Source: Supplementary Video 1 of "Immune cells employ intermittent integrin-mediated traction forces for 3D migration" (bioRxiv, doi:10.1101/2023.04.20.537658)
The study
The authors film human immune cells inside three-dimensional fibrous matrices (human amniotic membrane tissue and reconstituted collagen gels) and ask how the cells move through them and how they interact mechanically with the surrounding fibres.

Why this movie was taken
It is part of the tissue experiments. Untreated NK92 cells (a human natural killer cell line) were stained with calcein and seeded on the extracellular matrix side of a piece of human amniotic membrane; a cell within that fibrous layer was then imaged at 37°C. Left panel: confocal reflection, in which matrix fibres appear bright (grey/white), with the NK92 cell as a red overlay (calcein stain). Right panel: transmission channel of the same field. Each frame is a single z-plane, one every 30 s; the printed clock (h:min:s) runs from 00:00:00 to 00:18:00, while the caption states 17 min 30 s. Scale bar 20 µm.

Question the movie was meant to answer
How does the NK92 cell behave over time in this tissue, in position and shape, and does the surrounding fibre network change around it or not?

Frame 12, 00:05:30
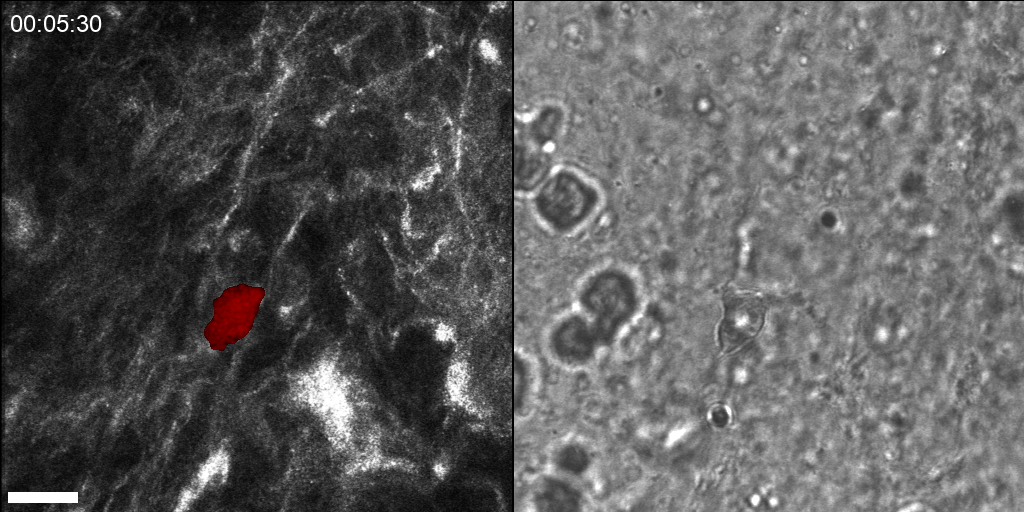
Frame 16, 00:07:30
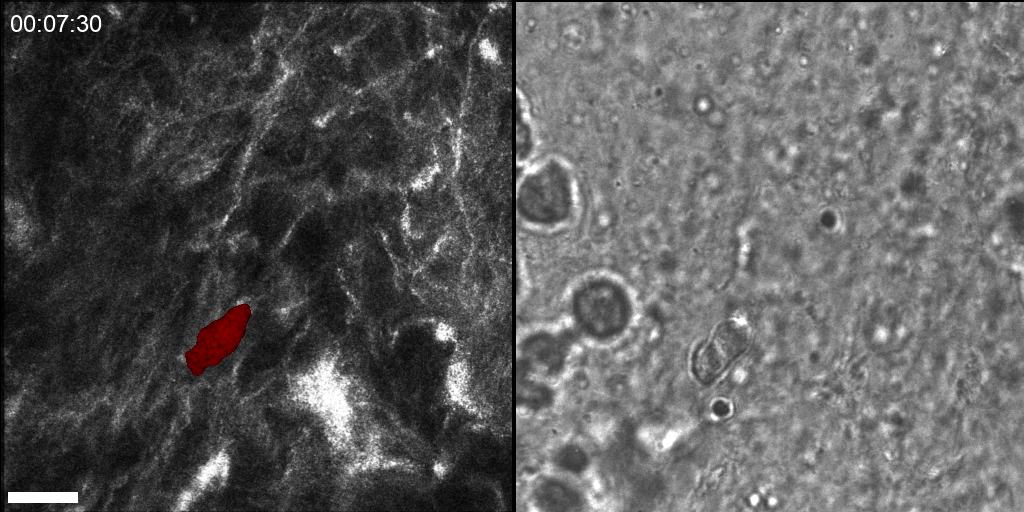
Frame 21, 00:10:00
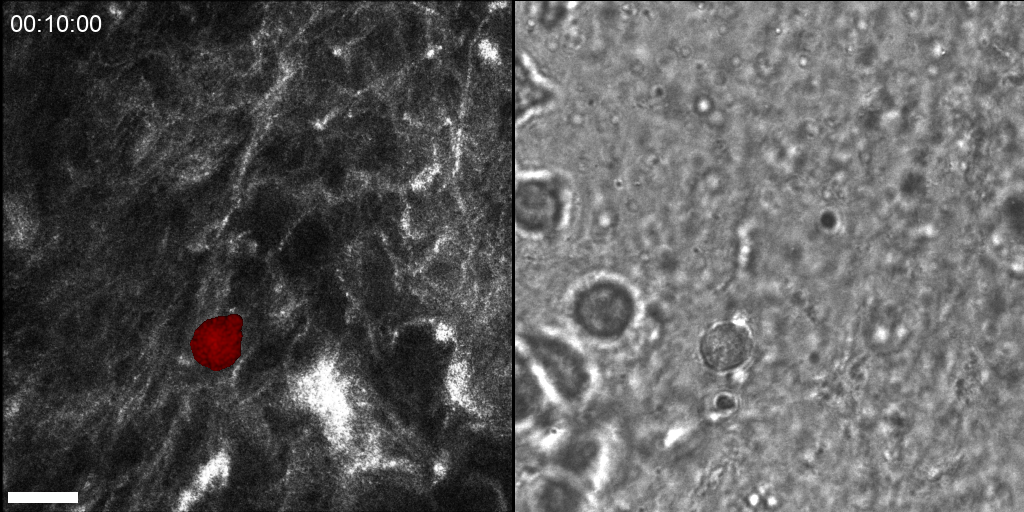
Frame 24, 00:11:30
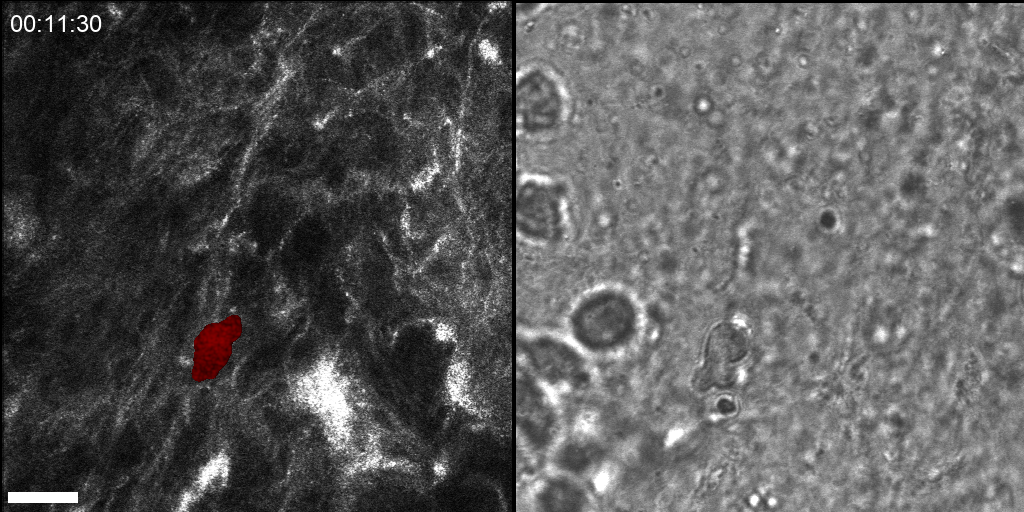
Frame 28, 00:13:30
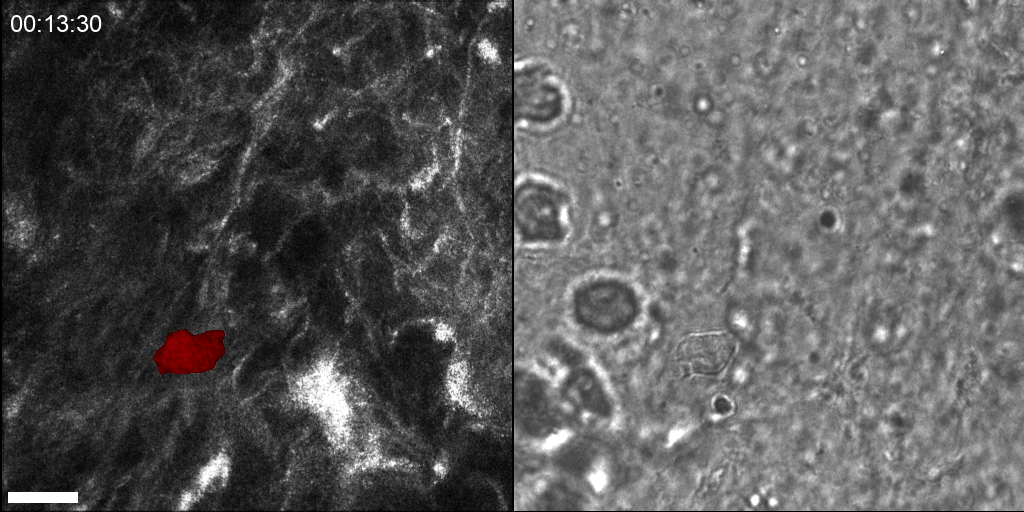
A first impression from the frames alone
An untreated NK cell draws fibres in from both ends over long range, not only slipping through pores. The earlier tracking notes show matrix about 35 µm behind the cell moving up to about 3 µm toward it. Matrix about 70 µm behind moves by up to about 1 µm, and fibres ahead to one side move about 1.7 µm the opposite way. Matrix across the axis and distant matrix to one side hardly move. Lymphocytes are usually described as weakly adherent amoeboid movers that leave the matrix intact. Two-sided convergence instead looks like a contractile dipole, which would need grip at both ends. Spread of the strain along the local fibre direction would explain its reach. Adhesion and myosin contraction are inferred, because neither is labelled.

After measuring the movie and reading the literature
Immune cell pulls tissue fibres from both ends
In one film, one natural killer cell in human amniotic tissue draws in fibres from behind and from ahead to one side for about eight minutes and they then mostly spring back as it speeds up, which the authors already report and plot from this same film.

What cannot be tested comes first. The movie has one z-plane and no cell-free field or relaxed reference, and no label for adhesion or myosin. The evidence is one NK92 cell and one sustained episode.

Within that limit the observation holds. Matrix is almost still in the first minutes. By frame 18 matrix 74 µm behind the cell has moved about 1 µm toward it and stays there to frame 31, while matrix ahead and to the left moves the opposite way, 1.3 µm at frame 18 and 3.6-4.0 µm at frames 31-32 in the strongest patch. Five of six front patches had moved by frame 18, and all six by frame 29. Maps show two opposed lobes, and drift is about 0.1 µm. The near-rear fibre seems to move 4-5 µm, but its tracking fails at frames 24-27, so that size is not reliable.

The cell itself is the likeliest puller. Three of three far-rear patches fall to half by frames 33-34. Three of six front patches do so then, two at frame 36, one not at all, as cell speed reaches about 11 µm/min. Grip, myosin and spread along fibres remain inferred. In collagen, the authors report fewer and smaller force peaks after myosin-pathway inhibition; integrin blocking was read as motility, not force.

Several results count against a clean dipole. Matrix ahead and below moves away by 0.8 µm. Sides move outward after frame 33, and the upper left shifts 1.3-1.7 µm at the end. The random-centre comparison is weak: about 2% during the pull and 3-5% after it. A second, out-of-focus cell overlaps the strongest front patches from about frame 27; nearby patches without overlap rise as well.

Repetition is limited. The pattern is clear in one of four other movies (Supplementary Video 5), weak in two, and absent or outward in Video 3, where several cells confuse the measure.

The finding is the paper's own. Fig. 1f-i is this movie flipped vertically, 30 s offset, with arrows converging from both ends and the same time course. The text states inward, long-ranging deformation along the path, in bursts. Fig. 2b and Supplementary Fig. 2 repeat the two lobes in collagen, and Fig. 3c links force to later speed. Dipole fields of tumour cells and stretch-recoil migration were known before. What remains is minor: whether a neighbour adds to one lobe of the published field.

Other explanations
1. Stage drift: far field stable to ~0.1 µm and motions opposed. <2%.
2. Focus or z tilt: rear fibres fade and change and the near-rear tracker fails at frames 24-27; the far rear keeps high match scores. ~5% as main cause, likely contributor to near-rear size.
3. Another cell: out-of-focus cells sit at lower left. One overlaps the strongest front patches late: dark fraction in the (75,400) patch 0.28-0.43 at frames 27-29 and in the (110,420) patch 0.15-0.32 at frames 29-32, with front displacement rising from frame 27. Against: 5 of 6 front patches already moved by frame 18; non-overlapped patches (110,460) and (140,450) also rise late, to 3.1 and 1.5 µm. Inward alignment with the tracked cell drops from cosine 0.89 (frame 18) to 0.64 (frame 32), which speaks partly for this rival. ~30% that it adds to the late front peak; ~5% as main cause overall.
4. Passive pushing by the cell body: may explain the outward front-below patch; not the inward lobes. ~3% as main cause.

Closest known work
Nearest is the source preprint 10.1101/2023.04.20.537658 (opened): same cell, same field, same conclusion. Left as new: only the late neighbour overlap and the outward front-below patch, both minor.
PMC4909212 (opened): elongated breast cancer cells give dipole-pattern contraction in collagen by reflection imaging, with pulling and pushing together; differs in cell type and a drug-relaxed reference.
PMC6414652 (opened): cells recruit fibres, then trailing adhesions fail, matrix recoils and the cell jumps forward; differs in synthetic aligned fibres and mesenchymal cells.
PMC9280074 and PMC3316584 (not opened; search openings only): force spread in fibre networks; 3D traction of invading cancer cells.

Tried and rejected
Drift as the cause. Random-centre null: weak, and as extreme after release as during it. Least-squares convergence points fell inside or beside the measured regions, so they did not identify the puller. Cone score failed in Supp. Video 3. Near-rear amplitude not trusted. First draft's 'release together' narrowed after a check. Searches found no closer paper than the source.

